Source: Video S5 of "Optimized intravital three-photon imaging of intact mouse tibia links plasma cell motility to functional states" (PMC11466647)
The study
The authors use a high pulse-energy 1650 nm laser to image bone marrow through the intact tibia cortex of living, anaesthetised adult mice, and test which laser settings suit time-lapse imaging of cells.

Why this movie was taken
It is part of the tests of tissue tolerance to the laser. A Prx1:tdRFP mouse was imaged at 4 MHz with 512 mW (128 nJ pulses) at the bone surface, well above the 120 mW limit set for the cell-tracking experiments. The site lies beneath about 100 µm of cortical bone and 40 µm of marrow; estimated power there is 98 mW (about 24 nJ). The site had already received 600 illumination steps, one every 0.5 s, before this recording. Magenta: tdRFP, in mesenchymal stromal cells and their progeny. Green: label-free third harmonic generation (THG), from refractive-index differences such as membranes and organelles, red blood cells and bone structures. Overlap looks white. Single 2D plane, one frame per 0.5 s, clock 0 to 198.5 s. Scale bar 50 µm (the bar implies a field of about 200 µm; the caption says 150 µm).

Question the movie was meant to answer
What, if anything, changes in the tissue during continued exposure at this power, and where and when?

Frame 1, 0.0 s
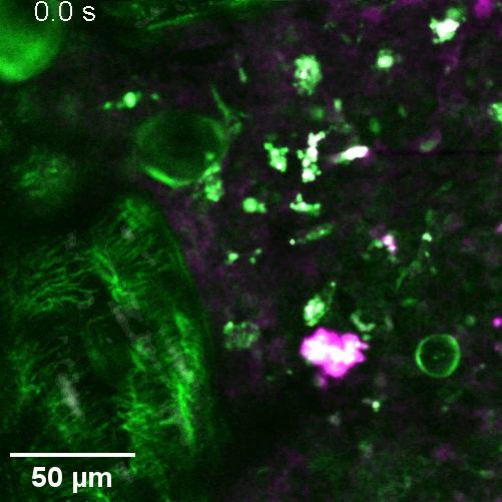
This is living bone marrow, where blood-forming cells mature among vessels, fat cells and a supporting network of mesenchymal stromal cells. THG picks out lipid and granule interfaces and bone. Bone probably projects into the plane on the left, its fine branching lines resembling canaliculi, the channels through which osteocytes exchange nutrients and signals and which THG shows well (PMC5655444). Smooth, dark-centred spheres about 17 and 35 µm across have THG-bright rims, as expected for lipid-filled adipocytes. Many cells about 10 µm wide are packed with THG-bright granules, probably granulocytes or macrophages, though THG alone cannot identify them.

The tdRFP network is only a faint haze here, whereas in two other recordings of such marrow from this study it fills much of the field. Bleaching by earlier exposure may explain this, but site and display scaling may differ. The strongest signal in its channel comes from a lobed body about 27 µm wide, one stromal cell or a tight cluster, where overlapping THG suggests autofluorescent pigment could contribute.

The experiment asks whether repeated intense pulses injure this tissue. Water absorption would warm it broadly, whereas nonlinear absorption would injure it at the focus, probably first where fluorophore, pigment or dense granules absorb most. After 600 earlier exposures, cells still have discrete outlines and separate granules, with no obvious rupture. This is not an unexposed baseline, however, and one frame cannot exclude injury already under way.

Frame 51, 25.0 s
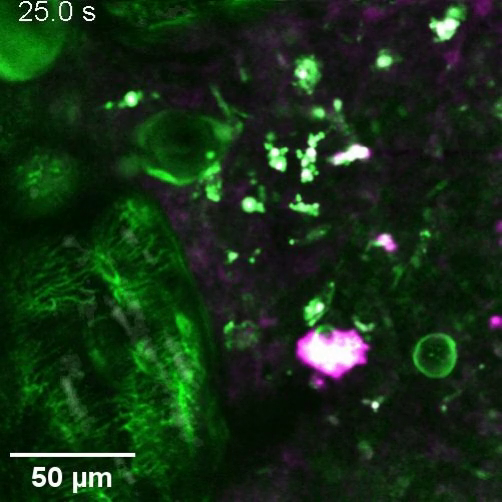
The brightest tdRFP-positive body forms the first visible compartment, a sign of local injury. Its signal fills in and spreads gradually from about 26–27 to 29 µm across, then by about 21 s a notch appears in its upper edge. By 25 s this is a round, dark-centred compartment about 6–7 µm wide with a THG-bright rim, meaning a sharp refractive-index boundary. It could be a small gas or vapour bubble, a swelling vacuole or a membrane bleb; one plane cannot separate these.

Two smaller tdRFP-positive bodies, higher in the marrow, also spread from the start, their bright areas growing by roughly half, so the change preceding the compartment is not confined to one cell. Bleaching alone would dim tdRFP, and similarly bright bodies in two other recordings of this study do lose signal. The brightening here therefore suggests fluorescent photoproducts forming in strongly absorbing material, though saturated display and slight refocusing could contribute. New pale profiles beside the larger adipocyte hint at a small focal shift.

Granule-filled cells only micrometres away, the small adipocyte and the bone keep their structure. That favours absorption at these bodies over uniform heating as the trigger, although background warming could still lower their threshold.

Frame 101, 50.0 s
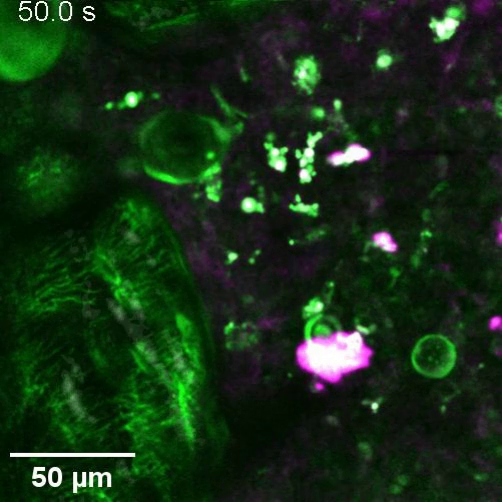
The injured tdRFP-positive body is still losing its structure. Its THG-rimmed compartment grows smoothly from under 10 µm to about 14 µm across and now protrudes beyond the upper edge, where the adjoining granule-filled cell looks shortened and probably pushed aside or out of the plane. The compartment shows little tdRFP. A bleb of the same cytoplasm would be expected to carry this soluble protein, so a bubble or fluid-filled vacuole seems more likely. Growth over tens of seconds rules out a single transient vapour burst; gas or fluid probably accumulates as each scan reheats the absorber. The inner THG ring could be a second interface or an optical effect of the curved boundary.

From about 46 s a second rounded bulge appears at the upper right of the body, suggesting that damage is spreading within it. Two smaller tdRFP-positive bodies also brighten slightly, without compartments. The small adipocyte, bone and most granular cells stay intact, so injury remains local.

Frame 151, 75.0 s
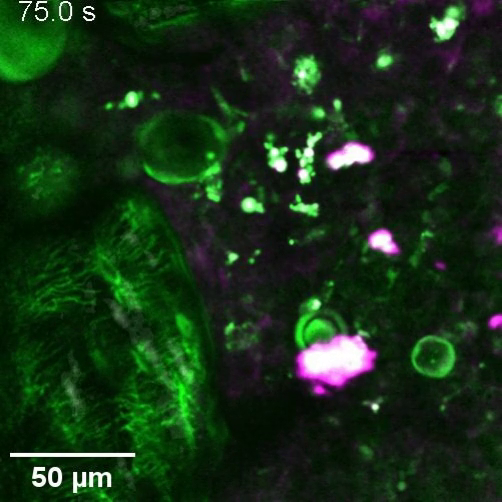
The other tdRFP-positive bodies keep advancing toward injury while it deepens in the first. The first body's THG-rimmed compartment widens steadily from about 15 to 20–21 µm, more than doubling its volume if spherical, and the adjoining granule-filled cell is shortened further. This sustained growth suggests that each scan adds gas, vapour or fluid faster than it can dissolve or drain away. The larger THG-bright disc inside may be an optical effect of the curved boundary. The upper-right bulge at 50 s flattens into the body, so it was not a second compartment.

The two smaller tdRFP-positive bodies go on brightening and spreading, from about 17 to 19 µm and 10 to 12–13 µm, and a small new spot strengthens nearby. Their resemblance to the first body's early phase suggests a shared, self-reinforcing absorption at several separate sites, though apparent spreading could partly reflect display saturation.

The small adipocyte becomes less round, perhaps through slight tissue movement or refocusing, but its rim stays continuous. Bone and most granular cells remain intact.

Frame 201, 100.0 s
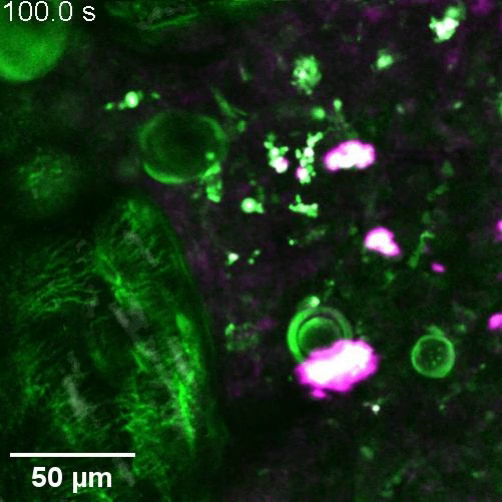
The injury keeps feeding itself. The THG-rimmed compartment at the first tdRFP-positive body widens steadily from about 20–21 to 26 µm, again roughly doubling its volume if spherical, with no burst or collapse. The body itself barely widens. Its upper edge is pushed down on the side facing the compartment, as if the growing volume displaces rather than consumes it. The inner THG disc opens into a ring that expands with the outer rim, which fits an optical effect of one curved boundary, though a true inner interface remains possible.

The two smaller tdRFP-positive bodies spread by about another 2 µm each. The lower of them becomes concave underneath from about 87 s, recalling the notch that preceded the first compartment, but no THG rim has appeared there. A nearby small tdRFP spot also enlarges.

Two granule-filled cells beside the upper body now start to glow in the tdRFP channel at part of their edge, while distant granular clusters do not. Their granules may be starting to form fluorescent products, or material from the neighbouring body may be reaching them.

The small adipocyte keeps its size and continuous rim, but gains THG specks inside, from slight refocusing or newly formed interfaces. Bone and most granular cells still hold their structure.

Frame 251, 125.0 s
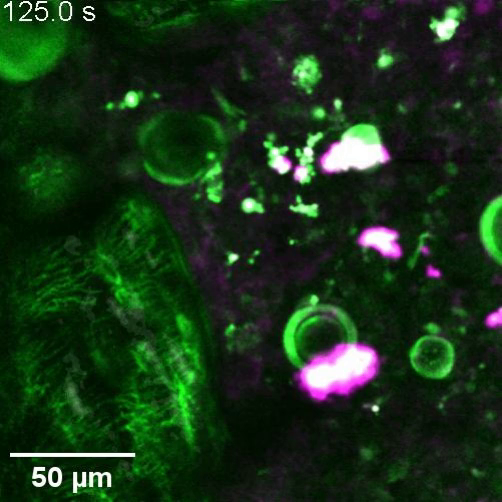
Injury now produces compartments at more sites, so the first was not a peculiarity of one cell. The upper of the two smaller tdRFP-positive bodies spreads from about 20 to 28 µm, and from about 110–112 s a THG-bright dome emerges on its upper side, reaching about 16 µm across by 125 s. The dome looks filled rather than rimmed, perhaps because the plane grazes its wall. A third, thick-rimmed compartment enters at the field margin from about 106 s, where a tdRFP spot had been brightening. Its visible arc soon spans about 28 µm, but its origin lies out of view. Brightening and spreading before the dome again suggest that absorbing material must build up or heat past a threshold.

The first compartment widens more slowly, from about 26 to 29–30 µm. If spherical, it gains roughly as much volume as in the previous interval, consistent with steady supply from the heated body. The lower body keeps spreading and becomes more concave, still without a rim. The two granule-filled cells beside the upper body gain more tdRFP-channel signal but no compartments, and small tdRFP spots strengthen nearby. The small adipocyte and more distant granular cells persist unchanged.

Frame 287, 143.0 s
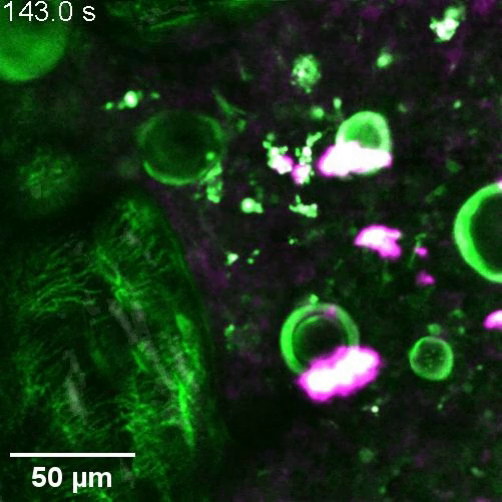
The largest injury compartment now pushes on the surrounding marrow. Its rim at the field margin advances about 10 µm inward, two-thirds of it in the first 9 s, and its visible arc lengthens from 28 to 41 µm. The nearest free tdRFP spot shifts about 4 µm away over the same period, while bone and distant granule-filled cells stay put, so displacement by the expanding volume is more likely than whole-tissue drift. The neighbouring THG strand also fades, perhaps pushed out of plane.

At the upper tdRFP-positive body, the dome widens from about 16 to 21 µm and its filled centre darkens inside a bright rim. That supports the plane having first grazed a curved wall. The body flattens beneath it, as at the first site.

The first compartment gains only about 2 µm, still compatible with steady volume supply. The lower body barely changes and remains rimless, so sites differ in threshold or absorbed energy. The small adipocyte's rim remains continuous.

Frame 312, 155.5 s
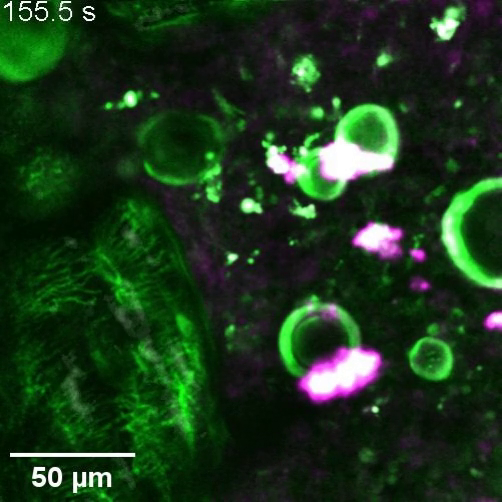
The upper tdRFP-positive body now drives injury from two sides. A second THG-rimmed compartment appears at its lower left by about 145–147 s and reaches roughly 19–21 µm across by 155.5 s, while the dome above widens from about 21 to 26 µm. The first compartment of the movie took about 50 s to reach this size, so the heated body probably now supplies gas, vapour or fluid faster. Alternatively, a compartment already formed out of plane, perhaps joined to the dome, is expanding into view. Neighbouring granule-filled material is partly covered or pushed aside, so this cell-scale neighbourhood is no longer intact.

The compartment at the field margin advances another 5 µm, and the nearest tdRFP spots shift 2–3 µm away, supporting displacement. Its wall also begins to glow in the tdRFP channel on the side facing the marrow, and two small tdRFP-channel spots now sit on the first compartment's far rim, where a granule-filled cell had been pressed. Displaced cells or protein may be collecting on these boundaries, or pressed material may be forming photoproducts. The first compartment gains only about 1 µm. The lower body stays rimless, although one lobe dims at the very end, too briefly to interpret. Bone and the small adipocyte's rim remain intact.

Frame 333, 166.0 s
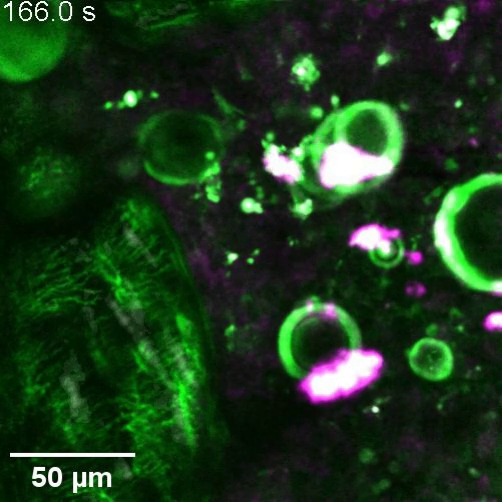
The last rimless tdRFP-positive body now also fails, and the two compartments at the upper body abruptly become one. The dimmed lobe of the lower body was the first stage of injury: by 157 s a THG-rimmed compartment about 10–11 µm wide occupies it, growing to about 14–15 µm, with a tdRFP-bright lobe of the body projecting into its centre. This body therefore had a higher threshold or slower heating, rather than true resistance.

At the upper body, the lower-left compartment grows smoothly to roughly 25 µm until 164 s. Around 165–166 s it gives way to a single larger outline shared with the dome. The faint nested contours at 166 s are mainly the old and new shapes overlaid, because the recording averages about four frames, so the switch itself probably took no more than about one 0.5 s step. Such a sudden change probably reflects coalescence, favouring bubbles sharing a fragile wall; rupture or a jump out of plane remains possible. In culture medium, gas bubbles made by femtosecond pulses also enlarge and probably coalesce under repeated pulses (PMC9643501). Nearby granular material shows again, so part of it had been hidden or displaced.

The margin compartment advances about 3 µm and its wall gains tdRFP-channel signal in patches, while the first gains just under 1 µm. Bone and the small adipocyte persist.

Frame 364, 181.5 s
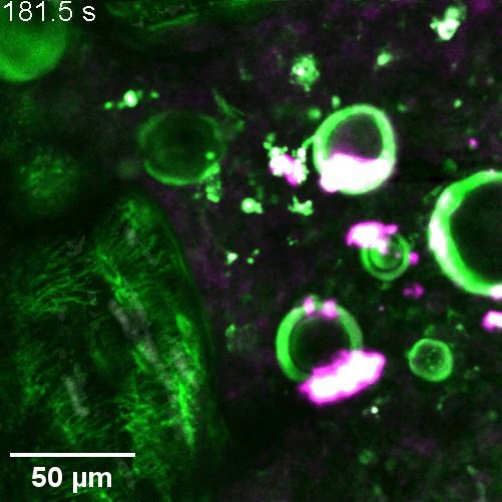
The two compartments at the upper tdRFP-positive body have become one, supporting coalescence. By 167 s a single THG rim, about 35 by 37 µm, encloses the site, with tdRFP material forming a shallow pool along one side. Two spheres of about 25 and 27 µm would combine into one of roughly 33 µm, so merging accounts for most of its size. Rapid rounding after a shared wall fails fits bubbles or fluid-filled cavities held by surface tension better than two swollen cells. The merged compartment then stops growing and narrows by about 1–1.5 µm, so supply probably no longer makes up for loss, though slight reshaping could contribute. From about 178 s faint tdRFP-channel signal also rises inside it, just above the pool. Granular clusters remain visible where the lower-left compartment lay, although their viability is unknown.

The lower body's compartment instead grows from about 14–15 to 20 µm, more than doubling its volume if spherical, and reaches a neighbouring tdRFP spot. The margin compartment advances about 3 µm and the first gains about 1 µm. Bone and the small adipocyte persist, so damage still centres on strongly tdRFP-positive sites.

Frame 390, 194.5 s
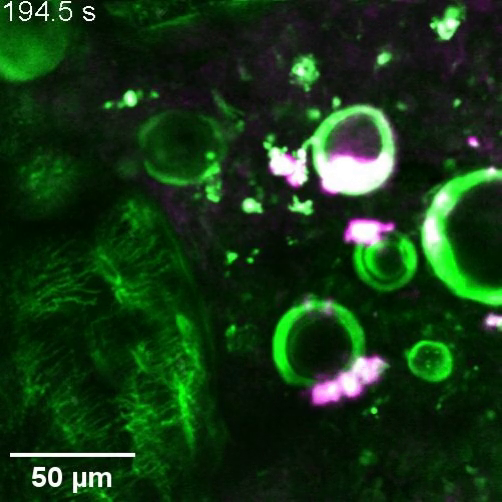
The lower tdRFP-positive body is still feeding its compartment. The compartment grows smoothly from about 20 to 25–26 µm, roughly doubling its volume if spherical. As at the first site, the THG inside it opens into a ring while the tdRFP material is confined to one side, so the same process probably operates at both. The tdRFP spot on its far edge has faded by about 188 s, perhaps displaced or pushed out of plane.

The margin compartment advances another 2 µm and the first gains about 2 µm, while the merged one holds its size, suggesting that its supply now roughly matches loss.

By 194.5 s the first body's tdRFP drops sharply, exposing separate lobes, after several weaker dips of about 2 s since 185 s. Because bone and background lose this channel too, only in the lower part of the scan and with almost no THG loss, a detector or acquisition change is likelier than cell lysis or bleaching. The small adipocyte keeps its rim, and bone keeps its fine THG structure.

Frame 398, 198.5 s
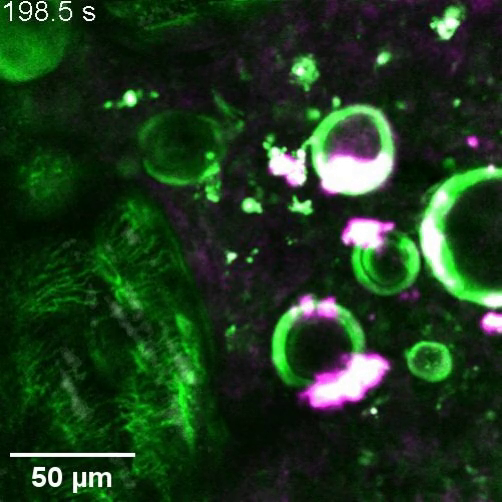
The first body's tdRFP returns within about 1.5 s, together with the same channel in bone and background. That is far too fast for new protein and too widespread for one cell, so it confirms that the drop was an acquisition change, not lysis or bleaching.

Injury meanwhile continues at the lower body, whose compartment widens from about 25–26 to 27 µm. The spot it had reached does not return with the channel, so it was lost from this plane; a second tdRFP spot, still just beyond the compartment, has been carried about 13 µm from its place at 125 s. The margin compartment advances about 1 µm and the first less than 1 µm, while the merged one holds its size, with supply there probably near loss.

Across the movie, compartments begin mostly at strongly tdRFP-positive bodies, at different times, and then displace nearby marrow. Those bodies spread while the diffuse tdRFP haze away from them fades by about a third, as bleaching would produce, so their brightening is a local change. Bone, the small adipocyte and many granular clusters keep their structure, which favours local absorption, probably making bubbles, over uniform heating as the trigger. Preserved structure does not prove that those cells are unharmed.

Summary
Marrow keeps blood-forming cells, fat cells and a stromal network beside bone. Here tdRFP in that network is only a faint haze, and repeated intense pulses injured a few bodies that shine strongly in its channel while most neighbours kept their structure. Each body first brightened and spread, from the start of the recording, then usually produced a rounded, THG-rimmed compartment.

The first body's compartment appeared at about 21–25 s and reached roughly 30 µm by 125 s and 37 µm by the end. Another entered at the field margin from about 106 s, its origin out of view. The upper smaller body formed a dome from 110–112 s and a second compartment by 145–147 s; the two fused abruptly at about 165–166 s into one roughly 35 µm wide. The lower body followed by 157 s and reached 27 µm by the end.

Local absorption probably heats these bodies, and gas, vapour or fluid collects faster than it can disperse. Smooth growth, rapid rounding after fusion and displaced neighbours fit bubbles held by surface tension, though one plane cannot identify the contents. In culture medium, femtosecond pulses leave bubbles of dissolved air and photochemical breakdown products that proteins stabilise (PMC9643501).

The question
The movie clearly shows that the tissue changes, and where and when. Damage is multifocal: its first compartment forms at about 21–25 s at the brightest tdRFP-positive body, and others follow from about 106 to 157 s. Comparing 0 with 75 s shows the first compartment and two other bodies brightening; 143, 164, 168.5 and 198.5 s show new compartments, fusion and displacement. Bone, the small adipocyte and many granular clusters keep recognisable structure. In two other Prx1:tdRFP recordings of this study lasting about 3 min, bright bodies dim and no new compartment is apparent, so neither change is inevitable during such imaging, though sites and settings differ.

It answers only partly why. Selective sites favour local absorption over uniform heating, and diffuse tdRFP fades by about a third while the bodies brighten, which fits local photoproducts. Temperature, compartment contents and viability were not measured. The 600 earlier steps mean these times are not total exposure to injury, and one power cannot set a threshold.

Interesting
1. Two granule-filled cells beside the upper body begin mainly THG-bright but gain tdRFP-channel signal from about 75–100 s, strongly by 155 s, while distant granular clusters do not. Granules or pigment may be becoming fluorescent photoproducts, or material may have moved in. The gain is clear; the cause is uncertain. Emission spectra and identical exposure of tdRFP-negative mice would separate these.

2. Bright tdRFP-channel spots appear on the first compartment's far rim, one faintly by about 125–143 s and two by about 155 s, near where a granule-filled cell had been. From about 147 s the margin compartment's wall also glows in patches. Compressed cells may be becoming secondary absorbers, so injury could pass between cells, or protein may collect on the boundary. I am moderately sure of the location and unsure of the mechanism. Fast z-stacks, a granulocyte or macrophage reporter and a death dye would test it.

3. The merged compartment gains faint tdRFP-channel signal inside from about 178 s, whereas the first stays dark. It could hold fluid with released protein, or show out-of-focus glow, so compartments may differ in content. Confidence is low. Z-stacks, an injected fluid tracer and post-exposure histology could distinguish gas from fluid.

